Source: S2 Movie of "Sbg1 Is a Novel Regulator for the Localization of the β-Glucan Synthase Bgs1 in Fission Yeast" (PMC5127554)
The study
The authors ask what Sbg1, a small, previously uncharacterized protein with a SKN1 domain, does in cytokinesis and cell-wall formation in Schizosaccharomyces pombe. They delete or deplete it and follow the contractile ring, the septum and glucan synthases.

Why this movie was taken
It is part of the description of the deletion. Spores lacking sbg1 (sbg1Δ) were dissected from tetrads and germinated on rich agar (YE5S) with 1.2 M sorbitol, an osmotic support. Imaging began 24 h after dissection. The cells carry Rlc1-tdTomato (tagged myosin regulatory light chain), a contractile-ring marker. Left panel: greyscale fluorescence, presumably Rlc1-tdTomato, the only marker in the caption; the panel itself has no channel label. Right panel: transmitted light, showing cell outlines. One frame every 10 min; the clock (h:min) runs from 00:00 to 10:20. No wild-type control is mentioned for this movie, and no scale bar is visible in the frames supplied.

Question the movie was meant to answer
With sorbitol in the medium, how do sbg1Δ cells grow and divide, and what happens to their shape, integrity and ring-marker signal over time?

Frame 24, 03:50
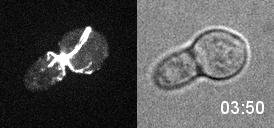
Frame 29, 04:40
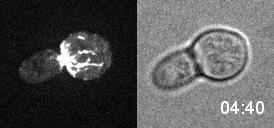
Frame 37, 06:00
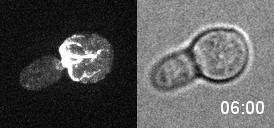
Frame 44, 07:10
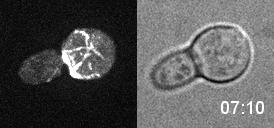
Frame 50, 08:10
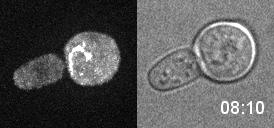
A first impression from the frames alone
Cables become mostly transverse only after the cell regains a long axis. Seen: while the compartment is round, the main bars at 03:50-04:00 and 07:40-07:50 slant from the neck side to one side of the far cortex, and other strands run lengthwise or meet in stars. After the lobe forms, the cables at 09:40-10:20 lie nearly parallel and roughly across the neck-to-lobe axis, rotated strongly from the earlier bars. Inference: loss of cell shape, and not only loss of Sbg1-dependent anchorage, may cause much of the earlier disorder; a modest protrusion could be enough to align the bundles. The same cell before and after serves as its own comparison, though the cell-cycle state probably changed too.

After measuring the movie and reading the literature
Crosswise cables come from a new ring assembly
In one mutant yeast cell, the neat crosswise myosin cables seen late are not the earlier tangled cables turned straight but a newly assembled set, so this movie cannot show that regaining a longer shape put the cables in order.

Fission yeast divide with a myosin ring built from cortical nodes, closed, then dismantled. Without Sbg1 the ring forms but hardly closes. The first reader saw tangled cables in a round compartment and crosswise cables once a lobe had grown, and proposed that shape aligned them.

What cannot be tested here comes first. There is no nuclear marker, no movie of a round cell building a new ring, no round wild-type cell and no reshaping. The case is one compartment of one cell.

The change is real in that compartment. Frames 26-46 have no preferred direction (S -0.04, coherence 0.20); frames 58-63 lie at 121-131 degrees, nearly perpendicular to the lobe axis (S -0.66), at every threshold tried. It is less clean than stated: partly transverse cables also occur while the compartment is round (frames 3, 10-11, 42-43), as does a coherent oblique double cable at frames 47-48.

The late cables are a new set. Between 08:10 and 08:50 most bright structure goes, leaving one patch; puncta, a mesh and then loops follow. The compartment was already elongated at frames 54-57 without transverse cables, and became crosswise as the mesh coalesced. Old cables turning into line is therefore unlikely.

Elongation was also not enough for order in two other compartments. The small compartment of the same cell, at aspect ratio 1.34-1.60, began a transverse line and collapsed to one side. In S6 Movie the lower sbg1-deletion compartment turned from tilted rings into a star lasting over three hours while elongated.

I narrowed my own account. New rounds ended transverse in 3 of 4 compartments, not all. Ring age does not predict order either: S6 lower went from a star-like tangle to a ring without turnover and without change of shape, S6 upper stayed a ring for three hours, and the S3 and S1 rings persisted. Some evidence fits a role for shape: strands in near-round compartments of S3 and S6 Fig C lack order. S4 Fig A goes the other way, with a lasting crosswise ring in a nearly round compartment.

The paper reports normal-looking assembly, long persistence, sliding and faulty disassembly, and an independent study describes assembly then unravelling over repeated cycles. Spheroplast work shows round cells building equatorial rings and cue-less rods building lengthwise ones.

Seen: turnover precedes the crosswise cables. Untested: what orients the new mesh. A fair test would compare round and lobed sbg1-deletion cells at equal time after node appearance.

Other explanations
1. Regained shape aligned the existing cables (first reader). Against: most old cables were gone before the new mesh, and four elongated frames were not yet transverse. For: protrusion did come before alignment. About 5%.

2. Shape oriented the newly built mesh. For: final cables nearly perpendicular to the lobe axis. Strands in the near-round S3 compartment (AR 1.02-1.19) have no steady direction, and S6 Fig C shows a round sbg1-deletion cell with disordered strands. Against: S4 Fig A shows one ring lying across a swollen, nearly round compartment for hours (by eye; AR not measured), and S6 lower ordered its cables with no AR change. The nucleus or node band could set the axis instead. About 40% as a contributor; not separable here.

3. Imaging effect. Saturation, projection and focus change are present, but the pattern evolves smoothly over six frames and survives thresholds. About 3%.

4. Sorbitol or wall recovery restores anchorage late. No wall or Bgs1 marker in this movie; S6 gives the same mesh-to-ring step without sorbitol. About 5%.

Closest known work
Nearest: PMC5066963 (opened, passages). Same: sbg1-deletion spores assemble rings properly, 72% of rings then disassemble without constricting; rings unravel and slide; cells are rounded and pass through several mitotic cycles. Differs: no cable-angle-against-shape measurement. Left as new: only the timing in one cell, with a fresh mesh becoming crosswise after a lobe appears.

PMC5863765 (opened, passages): wild-type and cue-less spheroplasts assemble rings; equatorial rings in spherical cells lacking Mid1 and tip cues; rings along the long axis in cylindrical ones. Same: geometry and bundle mechanics orient rings. Differs: not sbg1, no lobe. It cites cell shape as one factor in ring position and Sipiczki 2000 on random septa in spherical cells (reference title only).

Not opened, search listing only: PMC3240611 (spheroplasts regrow a growth zone), PMC4489101 (Bgs1 and Pxl1 anchor the ring), PMC3892166 (wall-defective cells with protrusions and failing rings), PMC12132425 (sliding, disintegrating rings).

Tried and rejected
- My own first reading, that fresh rings are ordered and old ones disordered, was dropped: S2 small collapses when fresh, S6 lower orders without turnover, and S6 upper, S3 and S1 rings persist.
- AR against S over frames 1-49: rho -0.22, p 0.13, serial data; over all frames rho -0.30, driven by the last frames. Both have the sign that shape would predict, but are confounded with the new assembly.
- Segmentation: first attempt crashed, second lost the neck axis in several frames; a check used. In S6 the cut between compartments jitters, so upper AR varies 1.22-2.15 in single frames.
- S7 has no swollen wild-type control.

